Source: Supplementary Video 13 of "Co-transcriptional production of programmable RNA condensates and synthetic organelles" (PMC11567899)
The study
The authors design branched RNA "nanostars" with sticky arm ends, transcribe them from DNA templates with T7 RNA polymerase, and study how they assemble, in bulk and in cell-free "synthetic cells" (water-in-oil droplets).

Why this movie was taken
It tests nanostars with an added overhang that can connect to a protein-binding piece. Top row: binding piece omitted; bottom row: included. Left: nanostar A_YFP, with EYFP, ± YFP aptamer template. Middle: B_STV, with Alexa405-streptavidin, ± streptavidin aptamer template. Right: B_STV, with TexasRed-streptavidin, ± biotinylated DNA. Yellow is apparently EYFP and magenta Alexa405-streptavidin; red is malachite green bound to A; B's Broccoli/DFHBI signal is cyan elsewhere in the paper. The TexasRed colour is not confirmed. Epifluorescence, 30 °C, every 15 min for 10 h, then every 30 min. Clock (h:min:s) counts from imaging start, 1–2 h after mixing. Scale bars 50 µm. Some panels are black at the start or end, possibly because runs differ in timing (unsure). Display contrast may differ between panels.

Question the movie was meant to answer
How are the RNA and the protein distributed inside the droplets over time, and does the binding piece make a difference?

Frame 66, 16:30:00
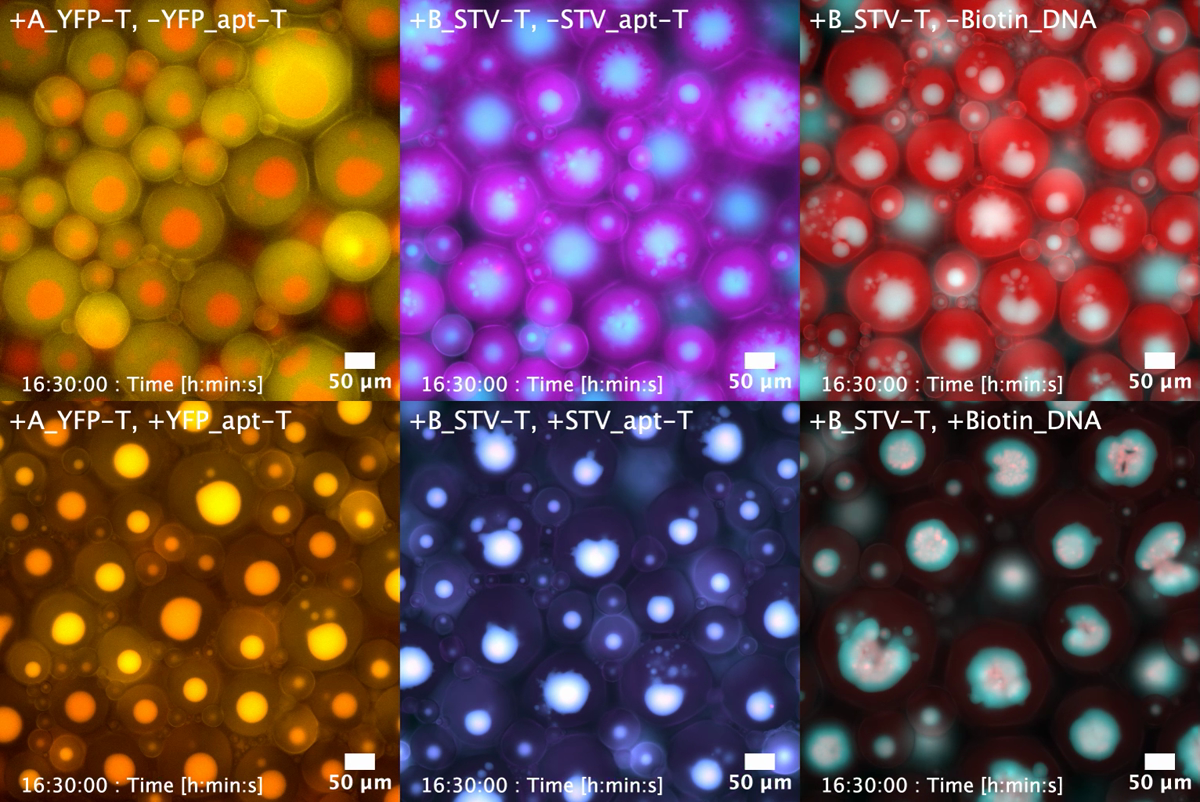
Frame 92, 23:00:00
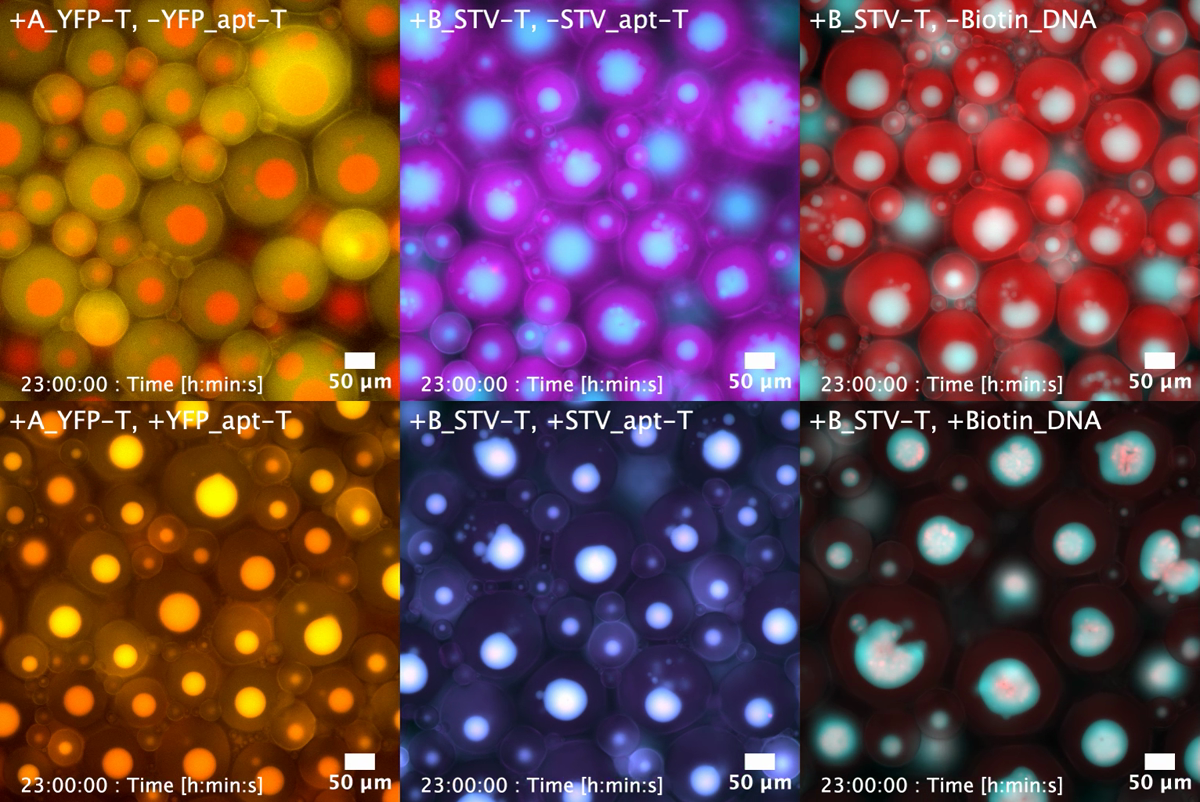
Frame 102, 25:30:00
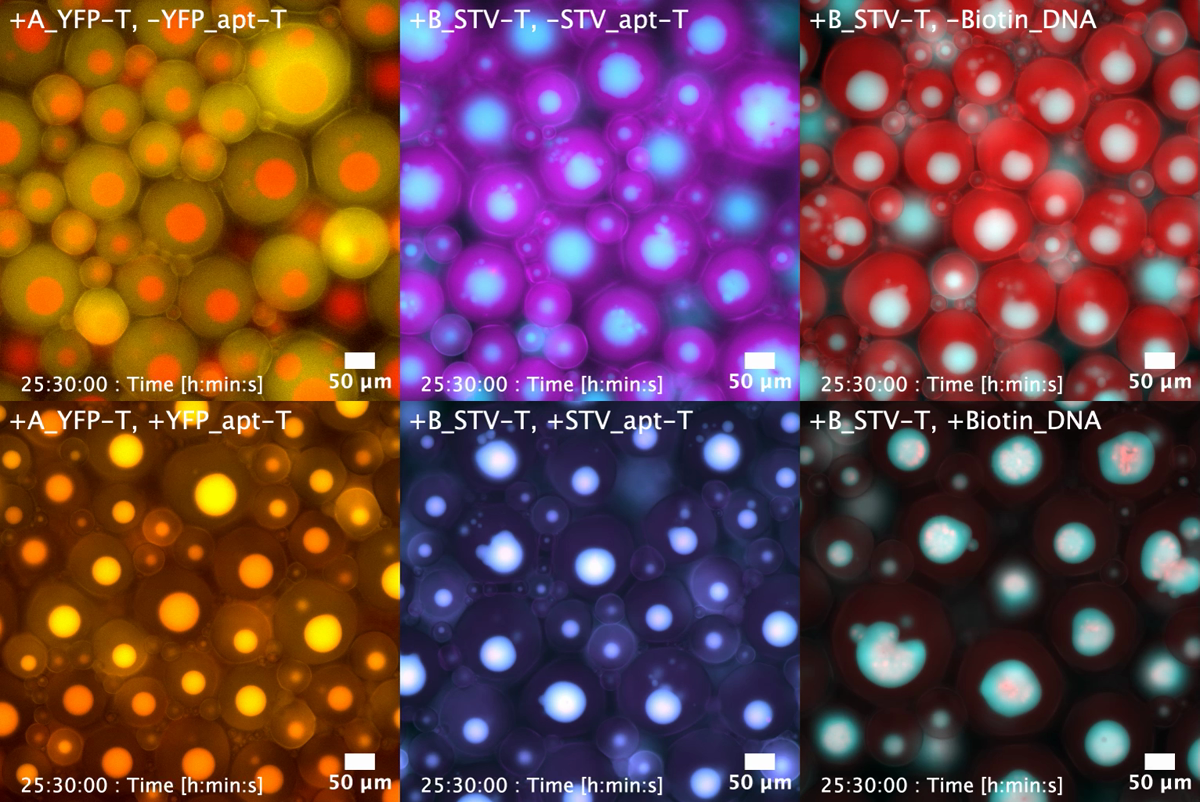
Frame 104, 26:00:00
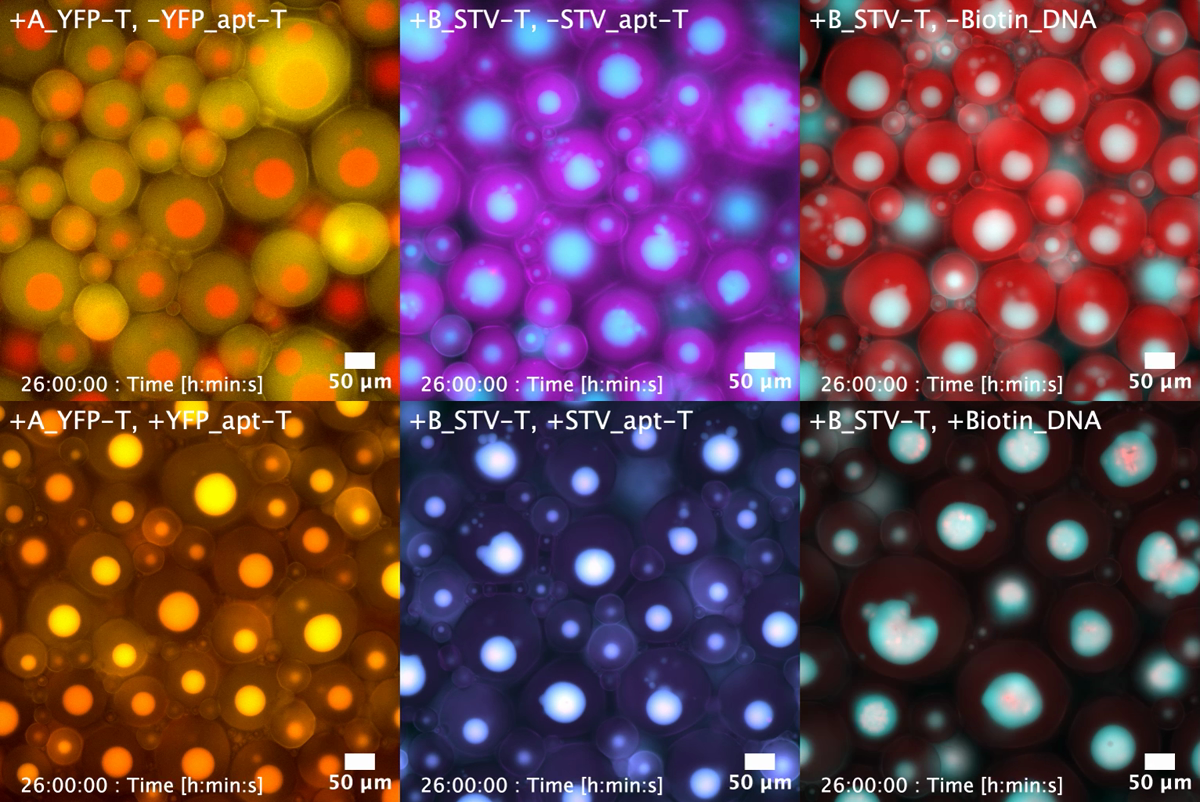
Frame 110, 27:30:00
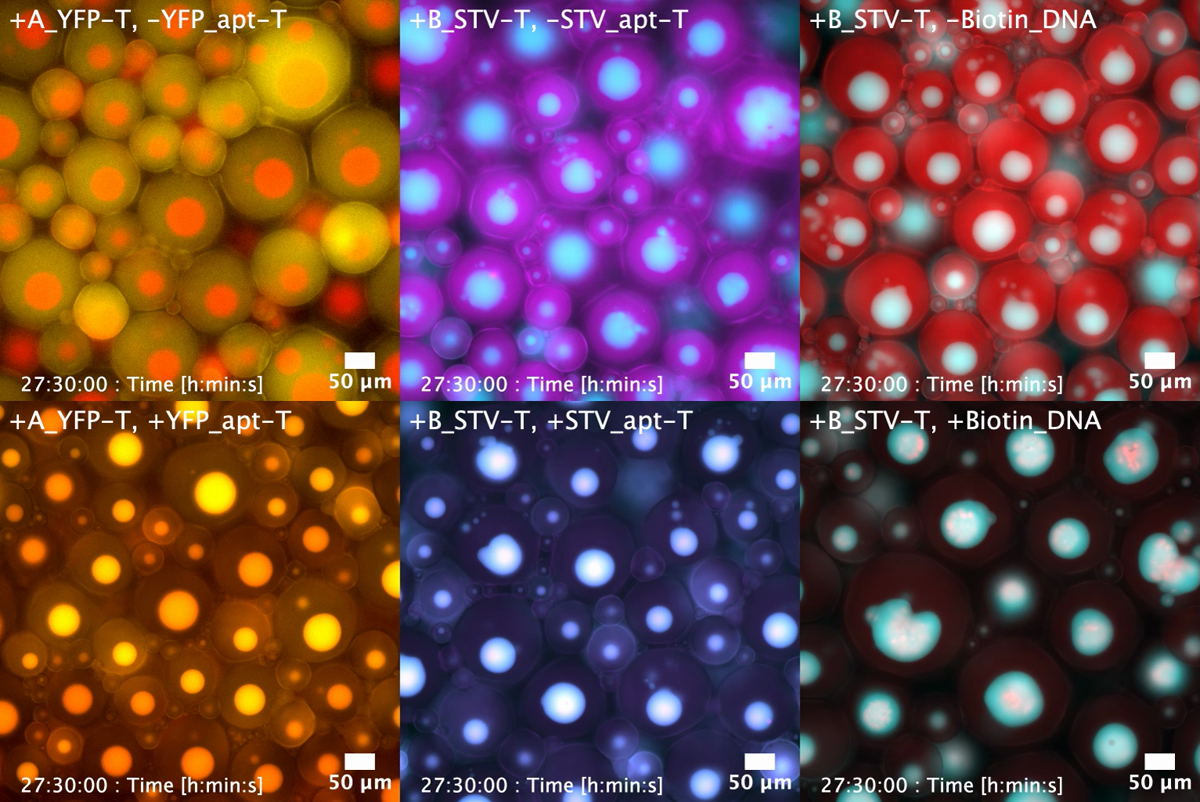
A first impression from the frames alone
Streptavidin appears to gather into one lasting patch inside bodies that have already rounded. Frames: one body looks evenly speckled at 14:00. From about 18:00-23:00 it has a compact, off-centre patch rich in the TexasRed signal, which stays on the same side to 48:00. Its neighbour with dark internal gaps at 14:00-16:30 gains a strong central patch by 23:00, while the body between them stays finely speckled. My notes call these cores speckled and slowly evening out, which does not explain a patch that becomes more distinct while the outline becomes spherical. Inference: heavily cross-linked, streptavidin-rich material may separate from linker-poor RNA as a second internal phase, or protein-rich material may close in on former pores. The patch could also be Broccoli-poor and not streptavidin-rich, or rotation may have brought it into view.

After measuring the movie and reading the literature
A streptavidin patch sharpens in one droplet body
Of the three RNA bodies named by the first reader, one does form a bright central streptavidin patch as its holes close, one had its off-centre patch from early on and merely turned, and one stayed speckled; no extra streptavidin arrives, and the protein mostly shrinks together with the whole body.

RNA stars were made inside droplets with a limited supply of biotin-tagged DNA that ties them to red streptavidin. The first reader saw streptavidin gather into a lasting patch after bodies became round, and suggested a second phase or closing of former pores.

First, what counts against this. Only one of the three named bodies forms a new patch. Measured without a threshold, the protein shrinks faster than the RNA in only two of eight bodies up to 23 hours, and in none of five by 47 hours. Red pore rims also occur without biotin. Bleaching, confocal time series and monovalent streptavidin, which would test the mechanism, cannot be had from this movie.

The patches themselves are real. In the left and right bodies they are bright in TexasRed and nearly flat in Broccoli. Fine protein texture is six to eight times that without biotin-DNA and over twice that with the aptamer. The authors' confocal images show off-centre patches in evenly cyan bodies.

The left body had its patch by 7 to 14 hours, at the contrast it has at 48 hours; the patch then turned through about 95 degrees. So it was not evenly speckled at 14 hours and did not keep its side. The middle body stayed speckled while measurable. In the right body pores closed between 7 and 29 hours, red at their rims rose by nearly half against about a tenth elsewhere, and the brightest pixels joined into one piece. Rim red exceeded all 67 rotated pore masks at five frames, by a small margin. Late brightness is partly saturated.

In eight of eight label-free, in-focus bodies total red changed by 3 percent or less from 10 to 23 hours. No new protein arrives. The half-maximum red core shrank by 13 to 30 percent in all eight, but mostly along with the body. Aptamer bodies show no such shrinkage, but were already compact, so they do not isolate biotin.

I infer that early-captured streptavidin is laid down unevenly and carried inward as the body rounds up; in one body pore closure makes a clear patch. Demixing is not excluded.

The paper already reports irregular, solid-like streptavidin clusters and explains them by early use of the anchor and by cross-linking; Figs S49 and S50 show three times only, and Fig. S48 even bodies without protein. What remains new is small: a fixed load, one pore closure and one rotation, in one field.

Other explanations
1. Turning of an existing patch: about 85% for the left body (about 95 deg turn, near-constant contrast). For the right body about 15% as main cause: texture can be followed by eye from frame 86 to 118 while pores close, though the view changes between 102 and 104.

2. A true second phase (demixing): about 15%. For: a connected, lasting patch in the right body. Against: the left patch neither grows nor rounds, the middle body stays speckled, and red does not finally contract more than Broccoli in any of 5 bodies. Not excluded.

3. Selective self-contraction of the protein framework: about 15%. For: half-maximum core area shrinks more than body area in 8 of 8. Against: only 2 of 8 by the threshold-free measure, none of 5 by 47 h.

4. Broccoli-poor rather than streptavidin-rich: rejected in left and right bodies.

5. New recruitment: rejected by load within 3% in 8 of 8 to 23 h. The later fall (right body -8%) is in the range of the fall in the no-biotin panel (about 167 -> 144), consistent with bleaching.

6. Focus or display: one chosen plane per time; an out-of-focus body (212,177) shows a centred peak in both channels, unlike the patches.

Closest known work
Nearest: PMC11567899 (source, opened): same patches at the endpoint and same early-capture and cross-linking explanation; left as new are only the time course in this one field, the fixed load, one body's pore closure and another's turning. PMC11289419 (opened): RNA nanostar condensates recruit streptavidin by aptamer; no biotin cross-linking or internal patch in the passages read. PMC9908939 (opened): non-uniform condensates from dynamically arrested phase separation; there polymer-poor droplets form inside, here pores disappear. PMC12606568 (not opened, abstract): chemically cross-linked porous condensate particles.

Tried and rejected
My first version said that the protein framework compacts by itself, from half-maximum core area. A threshold-free radius did not bear this out in 6 of 8 bodies to 23 h, nor in any of 5 to 47 h, so the claim was narrowed. The first count of nine label-free bodies was wrong: some touched the label or were out of focus; it is now 8. Pore-rim enrichment as a population effect was dropped: few bodies, and similar ratios without biotin. The aptamer panel gave no pores to test and no compaction to compare, being already compact. Two trackers lost the left and middle bodies after frame 102 at the panel label; the left was recovered by circle fit, the middle was not. Contrast over the whole body exaggerates the rise because it mixes core and rim; the core-only figure is given beside it.

